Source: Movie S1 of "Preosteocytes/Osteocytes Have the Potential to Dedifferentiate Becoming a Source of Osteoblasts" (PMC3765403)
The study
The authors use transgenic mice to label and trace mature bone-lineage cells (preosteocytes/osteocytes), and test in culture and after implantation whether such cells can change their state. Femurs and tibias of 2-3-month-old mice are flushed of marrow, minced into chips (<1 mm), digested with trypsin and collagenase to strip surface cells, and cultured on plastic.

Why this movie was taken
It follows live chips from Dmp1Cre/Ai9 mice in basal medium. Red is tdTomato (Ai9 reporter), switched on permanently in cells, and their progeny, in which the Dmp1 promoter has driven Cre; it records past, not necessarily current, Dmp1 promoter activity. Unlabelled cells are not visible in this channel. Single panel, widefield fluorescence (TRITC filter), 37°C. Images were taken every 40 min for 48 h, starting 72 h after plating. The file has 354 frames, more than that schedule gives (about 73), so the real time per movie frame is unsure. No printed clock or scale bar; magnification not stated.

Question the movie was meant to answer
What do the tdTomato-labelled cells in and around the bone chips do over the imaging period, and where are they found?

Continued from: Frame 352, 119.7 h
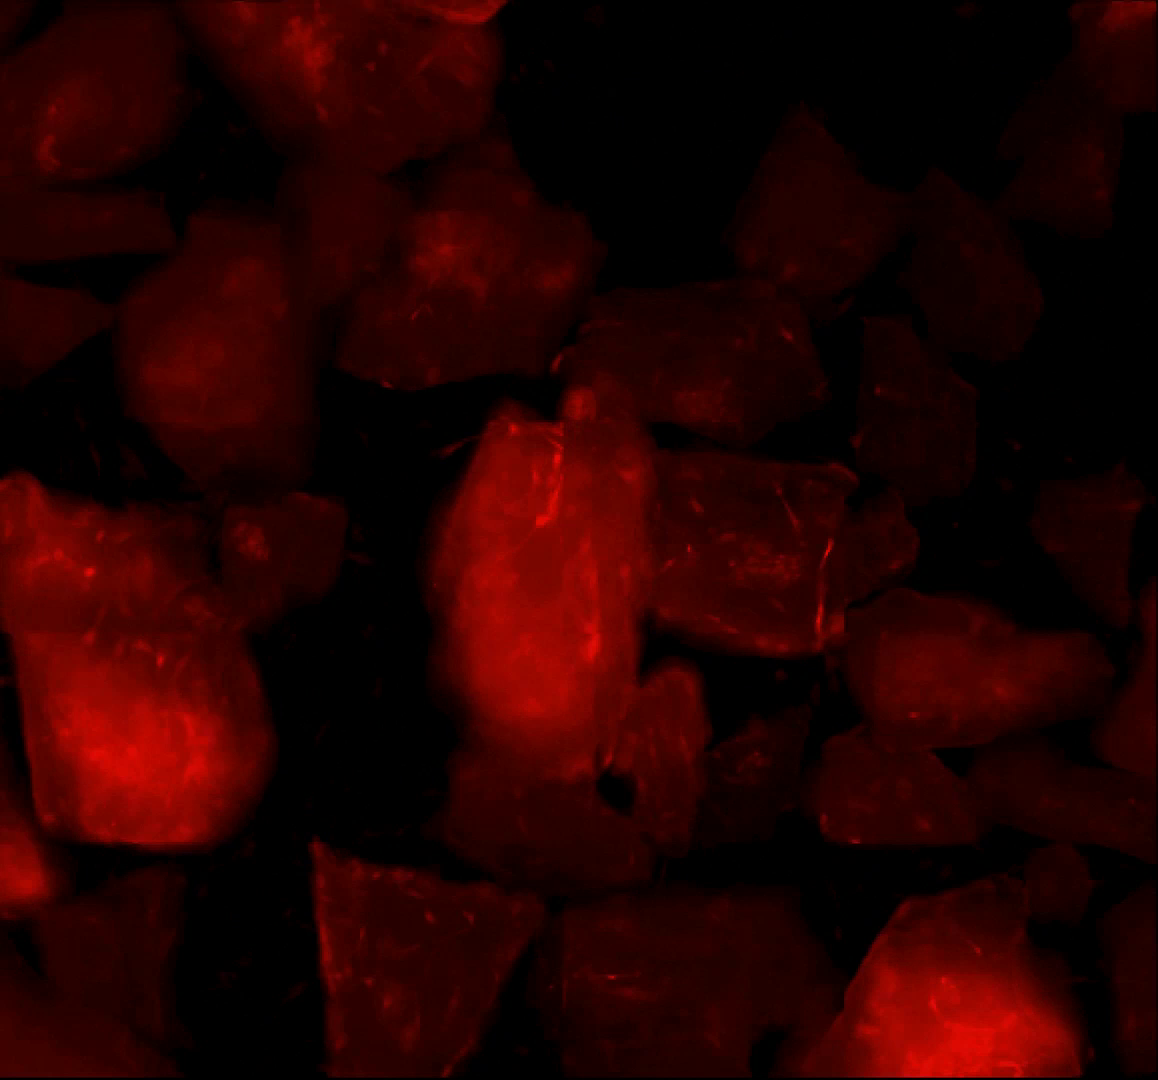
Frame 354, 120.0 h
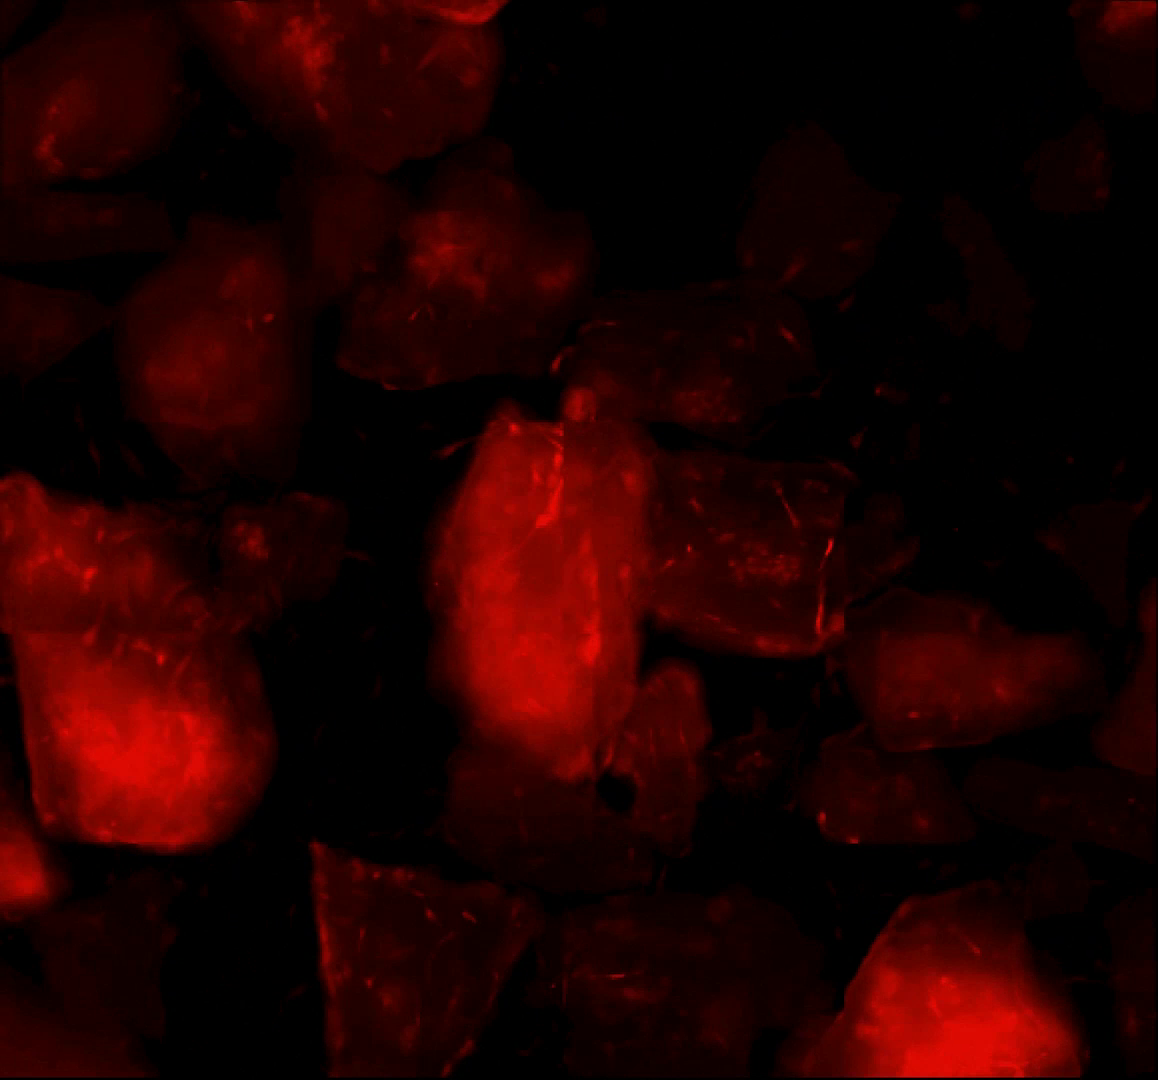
The labelled cells end the movie much as they were, with only minor shape changes over this short interval. On the squarish chip, stretched cells still line the cut edge and clustered interior puncta hold their places. The spindle at the central chip's upper corner stays tethered to the rim and does not pull free. All chips dim together, so the faint fragments vanish through illumination or exposure, not loss of tdTomato, while some thirty or more bodies remain detectable over bone-free plastic.

Across the recording, Dmp1-lineage cells appear in three settings: apparently confined within bone, motile on its surfaces, and, increasingly, spread and crawling on the plastic between chips. Cells crossed chip edges at the large chip's flank from about 91 to 94 h and at the small puncta-rich chip's corner at about 109.4 h. Escape from a lacuna was not followed, division was not established, and tdTomato cannot show whether these cells remain osteocyte-like.

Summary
Osteoblast-lineage cells become osteocytes as mineral encloses them. Dmp1Cre/Ai9 permanently marks cells with that history, and their progeny, with tdTomato. At 72.0 h nearly all marked cells lie within bone chips; only one or two soft bodies show in a gap above the large chip. Some interior clusters, notably in the small puncta-rich chip, keep their pattern throughout, as expected of osteocytes in lacunae, although focus and chip movement blur others. By about 77.6-82.6 h, cells on cut edges are alive and motile, switching between spindles and compact bodies, probably through actomyosin contraction and adhesion turnover. Between 84 and 101 h, cells wander over the large chip, sometimes reversing, and from about 91 h some cross its flank onto plastic. Labelled bodies in bone-free patches covering about a fifth of the field rise from at most two at the start to about seven at 99.1 h, almost thirty at 113.1 h and about forty at 117.1 h. One cell is followed off the small puncta-rich chip's corner at about 109.4 h; it then crawls, spreads and turns back. General brightness changes reflect illumination or exposure, not tdTomato production. Because the frame count does not match the stated schedule, all times and rates are approximate.

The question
The movie answers it largely. Labelled cells occupy the chips throughout, and those on exposed bone stretch, retract and crawl: compare the squarish chip's cut edge at 82.6, 101.2 and 120.0 h. Labelled cells also leave the chips and accumulate on plastic. Gaps that look almost empty in the bright view at 72.1 h hold more than twenty bodies at 106.9 h and 35 to 45 at 119.7 h, when similarly bright views show no bone beneath them. Many are elongated and crawl for hours. A focus shift near 106 h makes some easier to see, but the rise begins before it and continues after it, and edge crossings were seen directly. No cell was followed out of a lacuna. Dmp1-Cre also marks surface osteoblasts [PMC5282469], so surface cells that survived digestion remain a possible source, although the study's own histology reports them removed. Division was not established, and tdTomato cannot show whether these cells have changed state.

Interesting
1. Surface cells round up and re-spread at different times; one on the tapered chip's rim stays spherical from about 106.5 to 109.2 h, then flattens beside an arriving neighbour. This could be individual adhesion and contraction cycles. I am fairly sure of the shape changes, less of the cause. Myosin or ROCK inhibition, with faster imaging and a nuclear marker to exclude mitosis, would test it.

2. Some chips shift or turn: the wedge rotates about 10 degrees between 93 and 99 h and partly turns back by 113 h, and the small elongated chip moves closer to the central one. The notch strand also folds, then balls up. Cells, including unlabelled ones, may be pulling on fragments and soft matrix; drift is possible. Confidence is low to moderate. Cell-free chips, a membrane dye and blebbistatin would help.

3. The central chip's hooked, canal-like line holds its course from 82.6 to 120.0 h, while a separate file near its upper end lengthens and branches after 113 h. The line may mark a fixed vascular canal and the file motile cells near an opening, so canals might offer a route out. Confidence is low, since focus also changed. Two-photon tracking with second-harmonic imaging of collagen, plus photoconversion of interior cells, could show whether emerging cells come from lacunae.

